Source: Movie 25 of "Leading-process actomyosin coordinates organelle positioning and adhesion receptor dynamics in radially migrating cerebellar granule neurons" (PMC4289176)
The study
The authors culture cerebellar granule neurons from 7-day-old mice (C57BL6) with a few glial cells, whose fibers the neurons can migrate along. They use spinning-disk confocal time-lapse imaging to study organelles, cell-cell adhesions and the actomyosin cytoskeleton in these neurons.

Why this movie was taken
It is part of the description of adhesion molecules in untreated neurons; no drug is added. Neurons were transfected with two probes. Green is Cadm3-pHluorin, an immunoglobulin-family adhesion molecule carrying a tag that fluoresces only at neutral pH, so it is meant to report Cadm3 at the cell surface. Red is RFP-UTRCH-ABD, the actin-binding domain of utrophin, which the authors use to label stable F-actin. Single panel with both colours overlaid; the direction of migration is not labelled. One image every 3 min for 42 min; the printed clock (hours:minutes:seconds) runs from 00:02:59 to 00:44:59. Scale bar 10 µm.

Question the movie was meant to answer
Where is surface Cadm3 in the neuron relative to F-actin, and does either distribution change over time?

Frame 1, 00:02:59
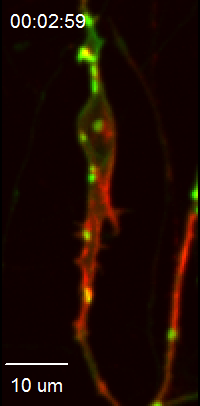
A cerebellar granule neuron migrates by extending a leading process, gripping its substrate (often a glial fiber) through adhesion molecules, and pulling its soma forward in steps. Other work places much of the pulling actomyosin in the leading process just ahead of the soma [PMC7490296]. Cadm3 binds partners on neighbouring cells, so the movie asks whether its surface clusters sit on the stable F-actin that could transmit force, and whether either pattern shifts as the cell works.

This neuron is bipolar, with a spindle-shaped soma about 6 µm wide. Its stable F-actin is polarized: about 60% of the cell's visible utrophin signal lies in one thick process, running from the base of the soma along its shaft and into short filopodia-like spikes. This is probably the leading process, though one frame cannot show direction. Cadm3 forms its brightest clusters on the opposite process, but by total signal it is shared about equally between that process, the soma with its faint rim, and the actin-rich process, where discrete spots lie on F-actin-rich stretches. Utrophin signal also overlaps part of the rear clusters, so Cadm3 is less polarized than F-actin and touches it at both ends. The clusters may be adhesions, but no contacting partner is identifiable; spots over the soma could also be Cadm3 in near-neutral internal compartments. A neighbouring neurite likewise carries Cadm3 spots along an actin-rich shaft.

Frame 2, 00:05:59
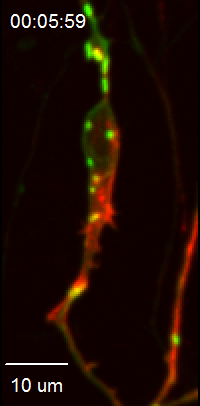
The neuron is reworking the F-actin of its thick process while keeping its overall polarity. The shaft, nearly straight 3 min ago, now kinks sideways about 20 µm beyond the soma, where an F-actin-rich wedge projects. Nearer the soma, the longer side branch has shortened to a stubby, spiky tuft, and the mid-shaft F-actin looks thinner. New protrusion or a local pull on an attachment could each make the kink.

The distal Cadm3 cluster is now an elongated patch overlapping F-actin just above the wedge, so it may be a loaded adhesion, though overlap does not prove linkage. The spots over the soma have changed arrangement, which suits mobile vesicles or membrane clusters better than fixed contacts; at 3-min spacing they cannot be matched individually. The large Cadm3 clusters on the opposite process persist. The soma has perhaps shifted about 1 µm toward the actin-rich process, but neighbouring neurites also move, so this is not yet clear migration.

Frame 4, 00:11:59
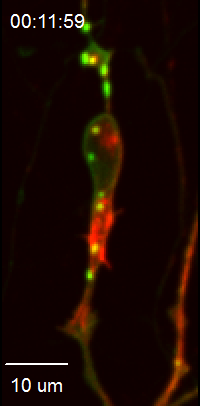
The neuron is concentrating stable F-actin in the proximal part of its thick process, just ahead of the soma, while the soma edges toward it. F-actin along the flank of the soma thins, and by 00:11:59 the dense, spiky zone extends farther down the shaft, filling the stretch that looked sparse. The soma has become a teardrop tapering into this zone, and the bare neck behind it has lengthened by about 1 µm. That gap is independent of the field-wide drift, so it supports slight forward movement or a rounding rear, probably under pull from ahead.

The distal Cadm3 patch weakens the loaded-adhesion idea: F-actin left it within 3 min, and a compact Cadm3 punctum with little F-actin now lies nearby. Another punctum persists within the dense F-actin. The kink has straightened and its wedge has spread into a broader, Cadm3-tinged veil, suggesting dynamic protrusion. The large Cadm3 clusters remain behind the soma.

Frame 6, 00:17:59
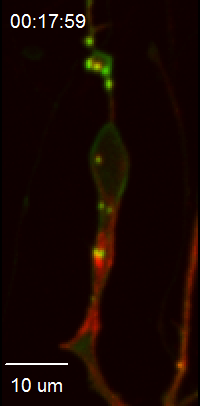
The neuron is advancing its soma slowly while the F-actin ahead of it moves forward with it. F-actin first clears beside the soma and packs into a compact, spiky wedge farther along; by 00:17:59 the densest part of that wedge lies about 4 µm farther from the trailing process than at 00:11:59, a thin strip links it to the soma along one flank, and its spikes are no longer seen. The wedge looks much fainter at 00:17:59, but a neighbouring neurite loses about half its utrophin signal and Cadm3 dims at the same moment, so this is probably a focus or exposure change and not loss of F-actin from the wedge. Measured against that neurite, the leading process keeps its F-actin, and a second dense patch stands out near the fork. The soma's rear edge and its widest part, which probably marks the nucleus, each advance about 2 µm, and the rear narrows, as pull from ahead would produce.

Cadm3 puncta over the soma can now be followed tentatively: one moves forward about 5 µm, and one nearer the front perhaps 8 µm. Both outpace the soma, which suits transport or membrane flow. Two puncta come to lie side by side against the F-actin wedge. The large Cadm3 clusters behind bunch together as the neck lengthens by about 2-3 µm, so they are not following the soma closely.

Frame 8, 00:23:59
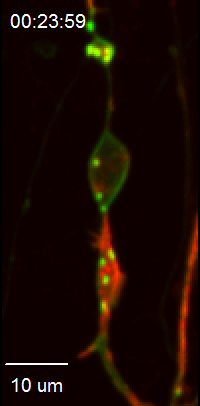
The neuron gathers its stable F-actin into a swelling just ahead of the soma while forward movement of the cell body slows. Utrophin signal returns in the cell and in the neighbouring neurite together within 3 min, which confirms that the earlier dimming was not loss of F-actin. The change that belongs to the cell is in shape: by 00:23:59 F-actin fills a spiky swelling with a bulge on one flank, while the dense patch near the fork has thinned. The soma rear advances about 1 µm while its widest part moves less, making it shorter, and a sharp constriction forms at its front, visible already at 00:20:59. The swelling may be staging contractile actin for the next pull; other work on granule neurons places myosin II and a contraction center in this proximal region [PMC7490296], but myosin is not labelled here.

Four Cadm3 puncta now lie in or beside this F-actin. Two others remain at the soma's front, so forward transport is not continuous. Farther along, the veil has collapsed to a thin spike. Behind, the large Cadm3 clusters compact and shift away from the soma, lengthening the neck by roughly 4-6 µm, mostly through their own movement.

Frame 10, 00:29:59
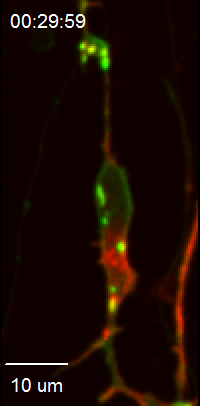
The neuron resumes migrating with a clear forward stroke: its soma moves about 5 µm in 6 min, while neighbouring neurites barely shift. The rear and the widest part both advance, the rear edge mostly in the first 3 min. The narrow constriction at the soma's front widens at first, then opens by 00:29:59, so the soma now runs broadly into the F-actin swelling. That swelling's flank bulge stays nearly in place, so the soma closes on actin already gathered ahead of it. This supports the staging idea, although pushing from behind is not excluded; a little F-actin also appears along the neck at the soma's rear.

Cadm3 puncta over the soma travel with it. Ahead, the four puncta regroup into three, but the end positions change by only about 1 µm, as anchored contacts might; these two end puncta lie on F-actin-rich stretches and the third does not. The large Cadm3 clusters stay behind and split into smaller spots, so this time soma advance lengthens the neck. Farther ahead, the spike grows into a longer branch and another fork appears, probably exploring new substrate.

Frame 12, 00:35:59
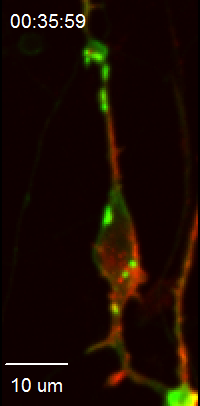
The neuron carries its forward stroke through: the soma now moves into the F-actin swelling gathered ahead of it. Its rear advances about 5 µm, more in the second 3 min, and becomes a tapered tail. The widest part shifts farther, largely because soma and swelling merge into one outline. The nucleus, unlabelled, has probably entered the former swelling. The flank bulge barely moves, and F-actin redistributes into a strip along one flank and the soma front, with fine specks over the cell body. Contractile use or redistribution around the nucleus could explain this.

Cadm3 on the soma flank advances about 4 µm and a bright punctum farther forward about 3 µm, while the punctum ahead of the soma stays nearly in place, more like an anchored contact. Behind, some Cadm3 spots now stretch 6-7 µm along the neck toward the soma, so the rear pool is not wholly left behind; neck F-actin also strengthens. The long side branch shortens. The leading process reaches toward a large Cadm3-rich structure of unclear ownership, possibly a contact.

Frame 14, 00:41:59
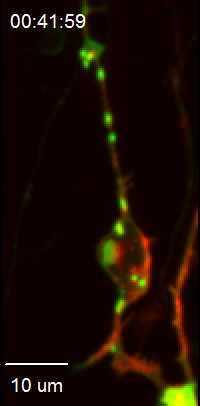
The neuron finishes its stroke by drawing in its rear: the rear edge advances about 4 µm while the bulk of the soma moves only 1-2 µm, so the tail shortens and the soma rounds. The flank bulge is gone; F-actin now lines that side as a continuous cortical band, perhaps contractile. Farther ahead, F-actin thickens in the branch reaching the Cadm3-rich structure, and the side branch regrows, possibly preparing another advance.

The Cadm3 punctum at the soma's front still hardly moves, strengthening the anchored-contact reading, and a further Cadm3 spot appears at the fork. At the rear, the flank cluster first stretches into the neck, then separates into two spots. Neck spots nearer the soma move farther toward it (roughly 3 and 5 µm) than those by the rear cluster, as membrane stretching would produce, though transport is possible.

On the opposite flank, the neuron raises a curled, cup-like protrusion carrying F-actin and Cadm3 at 00:38:59. At the same spot 3 min later lies an oval, Cadm3-bearing body about 4.5 µm by 2.5 µm, with F-actin along its inner side. Macropinosomes form when actin-rich ruffles close [PMC8355319], so a cup that folded in and closed is a good guess; a pressure-driven bleb is the alternative.

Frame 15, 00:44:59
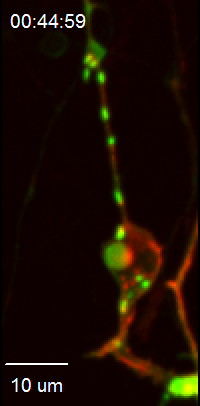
The neuron pauses after its stroke: its soma widens by about 1 µm and its rear broadens into a rounded shoulder, while the Cadm3 puncta inside the soma's front and the punctum just ahead barely advance. Stable F-actin fades along the front of the cortical band but continues around the rear shoulder, suggesting cortical remodelling or relaxation. Granule neurons usually do not accumulate F-actin behind the nucleus [PMC7490296], and here it appears there only after the main advance, so it is a poor candidate for the force that drove it. The side branch withdraws about 3 µm and the branch to the Cadm3-rich structure thins, so another advance is not yet being prepared.

The Cadm3-bearing body persists and swells from an oval to a nearly round shape a little over 4 µm across, still with F-actin inward. Its Cadm3 is even, and two to three times brighter than the soma rim, which a simple bulge of the same membrane would not explain; a neutral compartment fits better, though a Cadm3-rich bleb seen face-on remains possible. Neck spots now appear to move about 1 µm in opposite directions, which weakens my membrane-stretching explanation and favours local mobility.

Over the movie, F-actin stayed concentrated ahead of the soma until the soma moved into it, then lay mainly around the soma. Cadm3 kept its brightest clusters behind, but its total stayed more evenly shared between trailing process, soma and leading process.

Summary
A cerebellar granule neuron migrates by extending a leading process, gripping its surroundings and bringing its soma forward in steps. This neuron advances its soma about 20 µm over 42 min, toward the process rich in stable F-actin. At 00:02:59 F-actin runs from the soma along that process; by 00:11:59 it packs just ahead of the soma, and it moves forward as the soma creeps after it. The fainter F-actin at 00:17:59 is shared by a neighbouring neurite, so it is probably focus or exposure, not disassembly. By 00:23:59 F-actin fills a spiky swelling ahead of the soma while the cell body slows. From about 00:24 to 00:36 the soma makes its main stroke, its rear edge and a Cadm3 punctum on its flank each moving about 9 µm as the soma enters the swelling. F-actin then lines the soma; the rear catches up by 00:41:59, and the cell rounds and pauses by 00:44:59. This order suits pull from ahead, which other work supports for granule neurons [PMC7490296], but myosin and force were not visible. Cadm3 keeps large clusters on the trailing process as the neck stretches, while smaller puncta travel with the soma or hold position ahead of it.

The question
The movie answers partly. Cadm3 forms its brightest clusters on the trailing process, but early on only about a third of its signal lies there; the rest is split between the soma and the leading process. F-actin is more polarized, with 60-70% ahead of the soma (00:02:59 to 00:17:59). The two overlap in places: many Cadm3 puncta in the leading process lie on F-actin-rich stretches, and utrophin signal also overlaps part of the trailing clusters, but other puncta and the soma rim carry little. Both distributions change: more than half of the F-actin surrounds the soma once the soma enters the swelling (00:35:59, 00:44:59), while Cadm3 spots spread along the lengthening neck. However, pHluorin can also glow in neutral internal compartments, so some puncta may not be at the surface. One cell, 3-min intervals and no marked partner cell leave adhesion and linkage to actin unproven.

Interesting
1. A curled, cup-like protrusion with F-actin and Cadm3 appears on the soma flank at 00:38:59, and a Cadm3-bearing body with F-actin on its inner side takes its place, rounding to a little over 4 µm. A macropinosome from a closed cup is my best guess, a bleb the alternative. A brief acid wash would quench Cadm3-pHluorin on a bleb but spare a sealed compartment; z-stacks with a membrane dye and a fluid-phase tracer would help.

2. Cadm3 forms separate beads along the stretched neck by 00:44:59. They could be trailing contacts, mobile clusters or vesicles supplying the soma. I am confident of the beads, not their origin. In the authors' other Cadm3 movie, with Lifeact, a bright cluster at the soma's front comes to lie over the soma, then behind it, as the soma moves past, so some trailing clusters may begin as contacts ahead. Faster imaging, photobleaching and a labelled glial fiber would separate these.

3. The flank bulge of the F-actin swelling, and probably one Cadm3 punctum beyond it, hold nearly still from 00:23:59 to 00:35:59 as the soma arrives. The swelling may be anchored there as a traction site. I am fairly confident of the bulge, less of the punctum's identity. Traction-force imaging, local laser cutting and Cadm3 knockdown would test this.

